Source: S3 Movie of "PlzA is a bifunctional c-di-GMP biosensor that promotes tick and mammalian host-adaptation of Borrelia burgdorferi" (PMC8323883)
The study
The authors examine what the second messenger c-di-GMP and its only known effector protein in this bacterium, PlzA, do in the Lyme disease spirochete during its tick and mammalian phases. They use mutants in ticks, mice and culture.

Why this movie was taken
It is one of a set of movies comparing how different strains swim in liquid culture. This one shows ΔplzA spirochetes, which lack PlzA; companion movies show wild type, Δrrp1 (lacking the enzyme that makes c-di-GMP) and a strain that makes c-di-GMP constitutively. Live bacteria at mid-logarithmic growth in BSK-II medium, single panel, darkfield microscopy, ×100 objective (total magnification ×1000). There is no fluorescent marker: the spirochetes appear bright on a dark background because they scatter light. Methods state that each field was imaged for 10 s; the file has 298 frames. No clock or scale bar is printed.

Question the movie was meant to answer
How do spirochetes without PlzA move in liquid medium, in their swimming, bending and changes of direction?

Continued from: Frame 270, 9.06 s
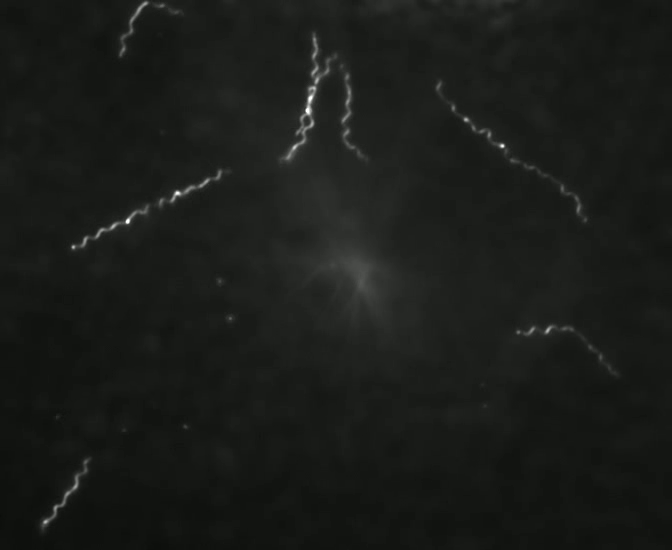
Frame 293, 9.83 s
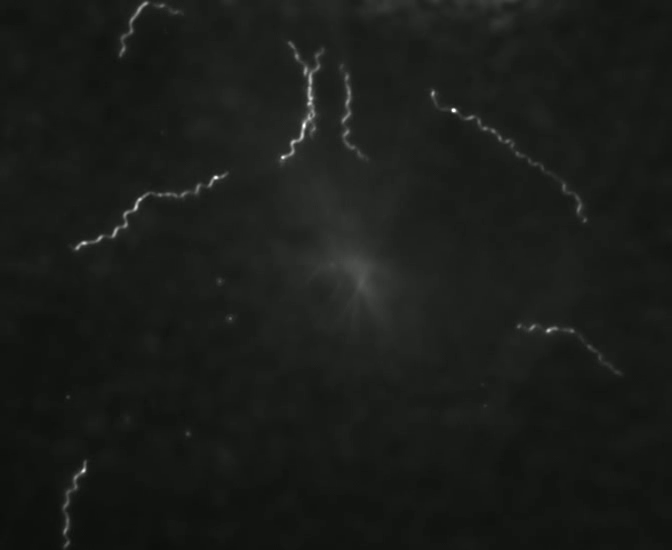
The long, formerly right-angled ΔplzA cell starts another flex and reverses it while its ends barely change position. By 9.33 s the half nearer the crossed pair has curved downward, and that arc holds to 9.56 s. By 9.70 s the half curves the other way, with rearranged crests in both halves, and a mid-body corner sharpens to 9.83 s. Reversal after a hold suggests renewed output from at least one polar bundle, not recoil alone. The dim gap again gives way to low waves beside the corner, so it is weak evidence for a division site, although easier bending near mid-cell remains possible.

In the crossed pair, the longer cell's upper arm swings across to the opposite side, mostly between 9.56 and 9.70 s, opening a Y above the contact; the shorter cell keeps the place it slid to. The short cell swings its lower end inward by roughly 15 to 20 degrees about a nearly fixed upper end. The second long cell relaxes, then rehooks only its upper arm; the far-side cell raises its inner arm slightly, and the two still cells remain quiet.

Over nearly 10 s, flagella mostly reshape bodies. The only clear net travel is the short cell's slow creep of about half its length and the paired cell's slide. Linking this to PlzA loss needs the wild-type movie.

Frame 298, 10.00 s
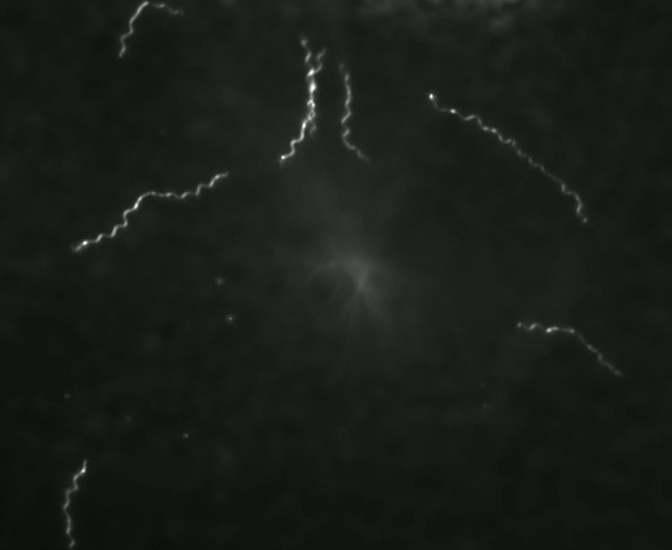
One free arm of the crossed ΔplzA pair swings back toward its partner, narrowing the Y it opened in the previous interval. It moves slowly to about 9.93 s, then faster to 10.00 s, and crests along the upper contact brighten and rearrange while the lower tips stay in place. A return this soon, confined to one end, suggests that its polar bundle changed output, although elastic recoil or a push from the partner could contribute.

The long, formerly right-angled cell holds its mid-body corner with only slight crest changes, another held flex. The second long cell slightly tightens or tilts its hooked tip, its lower arm quiet. The short cell swings its lower end a few degrees about a nearly fixed upper end; nearby specks shift slightly the other way, so drift does not explain it. The far-side and two still cells do not change. The recording closes with motor-driven bending still evident but no run, though adhesion to the glass remains a possible reason.

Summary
Periplasmic flagella anchored near both poles shape and drive each *Borrelia burgdorferi* cell. In earlier work, opposite rotation of the two bundles gives runs and same-sense rotation gives flexing. Throughout this movie, ΔplzA cells keep regular waves and most reshape themselves. The long cell holds a right-angle bend, rounds it by 3.54 s, straightens near 4.2 s, and then repeatedly bends, inverts an S (7.27 s) and straightens (7.78 and 9.06 s). The far-side cell flexes, pivots by about 25 degrees (4.95–5.32 s), then largely holds its bend. The second long cell reworks mainly its upper half. Two cells never change.

Two cells gain ground. The short cell creeps toward its lower end by about half its length in 10 s. The shorter cell of the crossed pair slides along its partner, mostly between about 7.0 and 8.4 s, when it covers roughly a quarter of its length. Neither makes a fast run.

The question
The movie answers this partly. Active ΔplzA cells flex and change curvature, often one half at a time, as the long cell shows at 0.00, 3.54, 4.85, 7.27 and 10.00 s. Swimming is weak: the short cell's creep and the paired cell's slide are the only clear net travel. Direction changes are pivots and swings; no cell runs and then clearly reverses. Motor states are inferred, since flagella are not visible.

The companion wild-type movie does not make this sluggishness special to ΔplzA. Of its two cells, one stays nearly straight and travels little more than one body length in 10 s, in bursts, while the other bends sharply and flexes with almost no net travel. Earlier work found the liquid swimming pattern of a *plzA* mutant indistinguishable from wild type, with swarming reduced (PMC4013479). With so few cells, 10 s and possible adhesion to glass, these movies cannot show that PlzA loss changes swimming; that needs many tracked cells per strain.

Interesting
1. The second long cell's lower tip stays within a narrow spot while its upper half works in repeated strokes from about 4.4 s, pausing from about 6.6 to 7.3 s, and its mid-body bend slowly opens. One pole may be adherent or its motors stalled. Confidence is high for the fixed tip, low for the cause. Test with optical-trap release, nonadhesive glass and labelled flagella.

2. The shorter paired cell shifts along its partner by about a third of its length by 10.00 s, both tips moving upward while the partner's lower tip stays put. A neighbour may offer purchase that open medium lacks; in other work, polymer networks such as methylcellulose speed *Borrelia* swimming (PMC7225975). Passive sliding or recent division could also contribute. Confidence is high for the slide, low for its cause. Test with differently labelled cells, and in viscous medium.

3. The long cell, nearly twice the length of the short one, often bends near mid-cell, and a dim stretch there comes and goes. A softer division site could explain it, since division sites usually form at mid-cell (PMC13712777); so could the zone where the two polar bundles overlap (PMC7225975). Confidence is low. Test with membrane or division-protein labels, comparing bend position in dividing and nondividing cells.

